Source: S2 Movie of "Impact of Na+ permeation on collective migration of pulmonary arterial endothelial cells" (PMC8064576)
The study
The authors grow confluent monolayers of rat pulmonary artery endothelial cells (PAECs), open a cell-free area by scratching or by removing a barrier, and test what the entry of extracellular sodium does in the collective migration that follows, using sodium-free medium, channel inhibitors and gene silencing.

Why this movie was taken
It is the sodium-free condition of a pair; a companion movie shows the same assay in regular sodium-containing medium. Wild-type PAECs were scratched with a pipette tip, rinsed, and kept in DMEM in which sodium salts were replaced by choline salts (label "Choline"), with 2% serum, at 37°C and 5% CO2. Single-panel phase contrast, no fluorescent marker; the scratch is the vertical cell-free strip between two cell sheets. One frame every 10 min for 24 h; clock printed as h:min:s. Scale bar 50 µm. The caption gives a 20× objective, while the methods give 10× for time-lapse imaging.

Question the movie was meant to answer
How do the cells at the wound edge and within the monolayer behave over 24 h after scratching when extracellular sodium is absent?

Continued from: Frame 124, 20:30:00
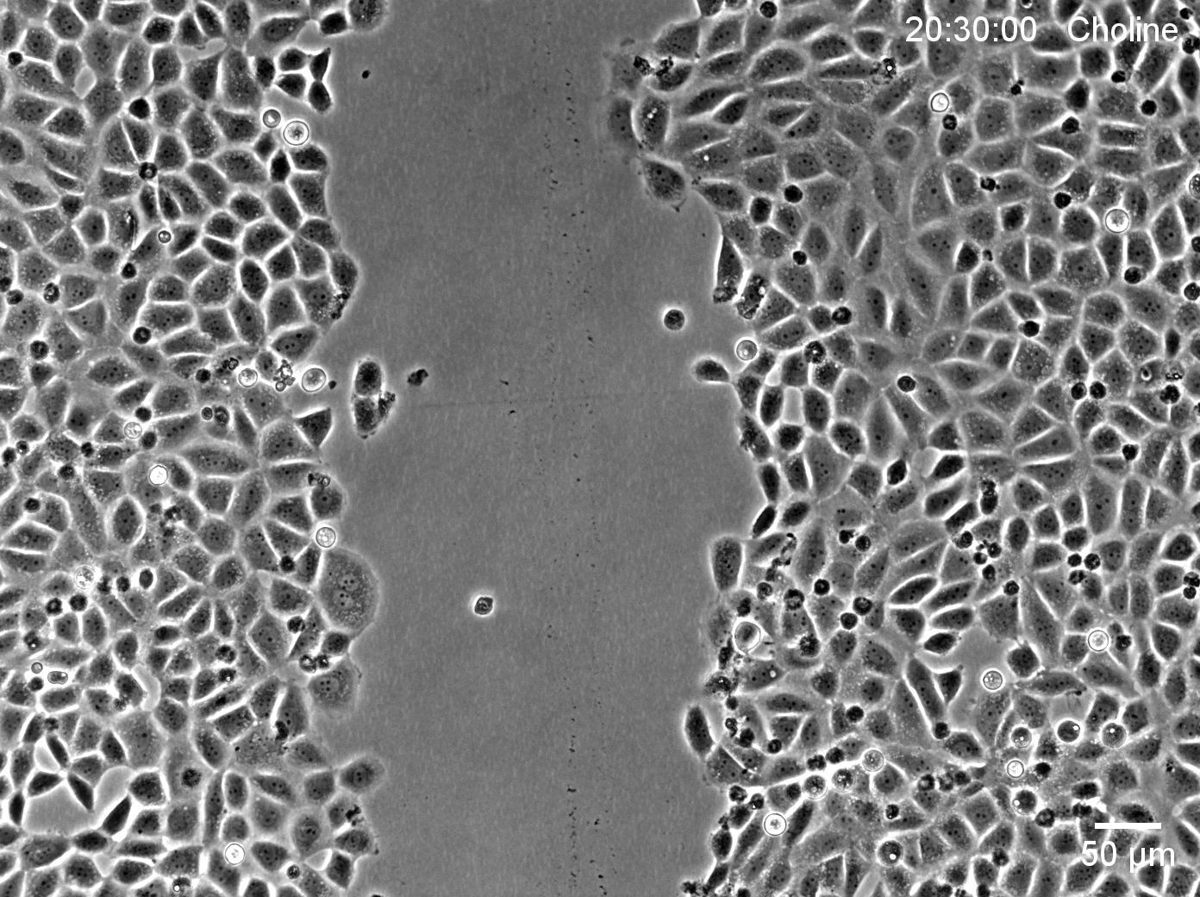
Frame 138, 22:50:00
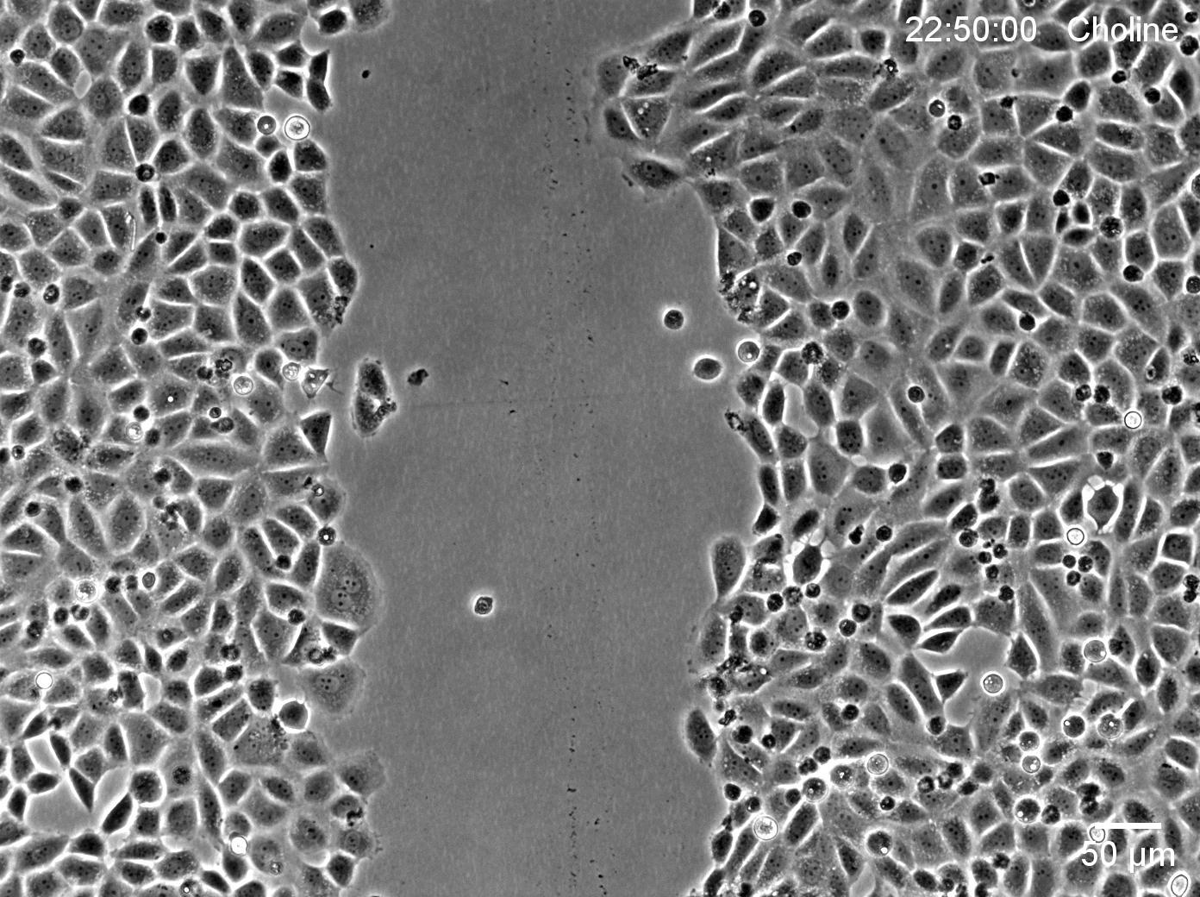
The endothelial sheets are still losing cells, at about the lower level of swelling seen at 20:30 (roughly 25). In one sheet, a cell blebbing at 20:50 is a smooth sphere by 22:00. Another, blebbing by 21:20 beside older remnants, becomes smooth only by about 22:40. New deaths this late argue against real recovery.

Cells are also still dividing. One rounds up dark within a bright halo by 21:30, and by 22:10 smaller dark cells lie in its place, probably its daughters. Two more round up between 22:30 and 22:50 within bright clefts crossed by fine strands. They stay compact and dark, so they are probably entering mitosis; the strands then would be retraction fibres that keep a rounded cell anchored where it had spread, rather than torn contacts of dying cells.

Several older spheres darken and collapse, yet the one in the large opening has now stayed round for about 11 hours. That opening stays unsealed.

At the wound, a margin cell tethered by a thin tail lets go and is oval and isolated by about 22:10, so the last contact with its sheet has failed. Cells at the projecting margin reshape and gain only about 10 µm on average. Local motility thus survives late into low sodium, but without collective closure.

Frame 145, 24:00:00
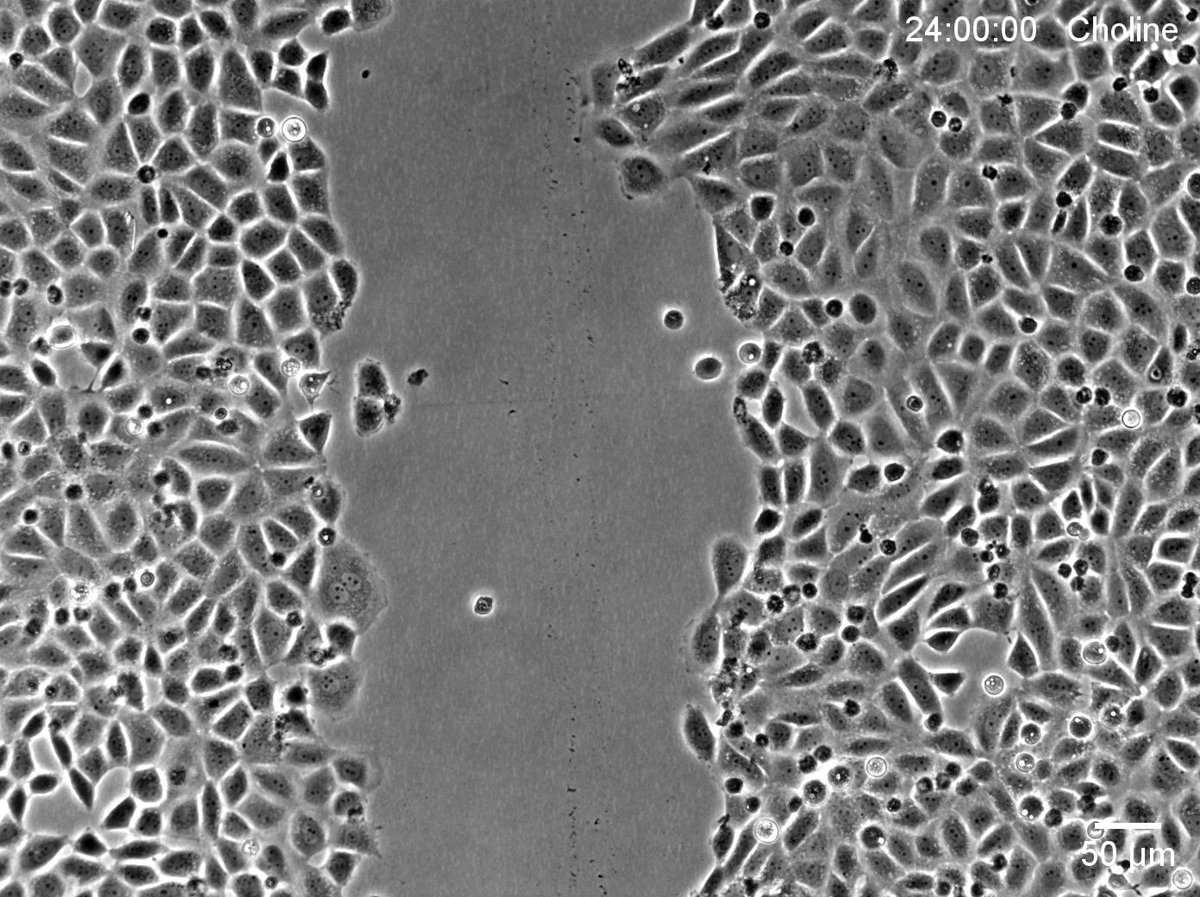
The endothelial sheets end the 24 h still dying, dividing, patching small losses and leaving the wound open along its full length. About 82% of the original gap remains, against about 28% in the sodium companion. In one sheet, cells pull apart from about 23:10 and by 23:40 leave a new opening roughly 50 µm wide, crossed by fine strands beside a bright, probably blebbing cell. It is still open at 24:00.

In the opposite sheet, both cells that had rounded within bright clefts divide. One shows two dark daughters by 23:10, which flatten by 23:40; the other has become two by about 23:30, and they lie side by side at 24:00. Their clefts narrow or close as the daughters respread. Near the margin of the first sheet, another cell rounds up and is replaced by two dark daughters at 23:40. Cells can therefore complete mitosis after a full day in choline.

An older sphere collapses around 23:20, yet the one in the large opening persists.

At the projecting margin, cells reshape and gain only a few micrometres more. Local protrusion, repair and division outlast collective advance, consistent with a need for sodium; but widespread death, choline itself and lost nutrient uptake could all contribute, so the pair of movies alone cannot isolate channel-mediated sodium entry.

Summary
Endothelial closure normally needs edge cells to turn protrusion into traction while junction-coupled followers move with them. Here the confluent sheets adjusted locally at 00:20 and gained about 10 µm on average by 01:30, more in recesses. By 04:30 most of the margin had stalled. Death, first seen at 00:20, then spread through both sheets: about 15 blebbing or swollen cells at 06:50, roughly 35 from 09:40 through 18:30 and roughly 25 by 22:50. Cells typically contracted, blebbed, swelled and later collapsed, which probably reflects apoptosis followed by membrane failure. Division never stopped: about ten cells could be followed from dark rounding, or from anaphase, into daughter pairs, from the first minutes to 23:40. Survivors covered many single losses, but openings about 50 µm wide persisted.

One projecting cohort crept forward throughout, its front ending about 80 µm ahead of the cut, and a recess in the opposite sheet filled by about 50 µm. Elsewhere the edge moved little, and about 82% of the gap was still open at 24:00.

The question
With extracellular sodium largely replaced, most edge cells stall after brief spreading. Some protrude and withdraw, a few detach or die, and only local stretches advance (00:00, 06:50, 11:50, 24:00). Within the sheets, cells reshape, contract, divide and seal small gaps, but many die and some openings remain (11:50, 17:00, 24:00). The movie answers clearly what the cells do, though deep cells were not tracked for speed or direction.

The sodium companion sharpens the comparison. Its gap shrinks by the same tenth over the first 4 h and also slows, so the early spread and pause do not depend on sodium. The two part after about 5–6 h: at 12 h about 83% of the gap remains in choline and 71% in sodium, and at 24 h 82% and 28%. What is missing in choline is the sustained phase of migration. The companion also contains dying cells, about a dozen or fewer at the times inspected, so death is raised in choline rather than unique to it. With one field per condition, death, choline itself, altered pH or calcium, and lost nutrient uptake remain alternatives. Channel-mediated sodium entry is not isolated.

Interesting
1. One cohort keeps advancing. Cells in the projecting stretch elongate toward the wound and remain mostly continuous by 24:00, so collective movement can survive low sodium. The advance is clear; local differences in density, adhesion or residual stress are guesses. Tracking, traction-force microscopy and junction imaging across replicates could test them.

2. Dying cells stay swollen for very different times: some collapse within an hour, an isolated cell in the gap lasts nearly two, one at a margin over nine and one in a large opening about twelve. Slow choline, chloride and water movement might set this time. The sequence is well supported; its mechanism is uncertain. Caspase reporters, propidium iodide and volume imaging in choline, NMDG and sodium media, with caspase inhibition, could separate apoptosis from swelling.

3. Small gaps reseal, some around dead cells and some as mitotic cells respread, but openings about 50 µm wide persist between contracted cells. Repair may fail above a size or tension threshold. The persistence is clear, the threshold speculative. Laser ablation of one or several cells, with and without myosin inhibition, could test it.

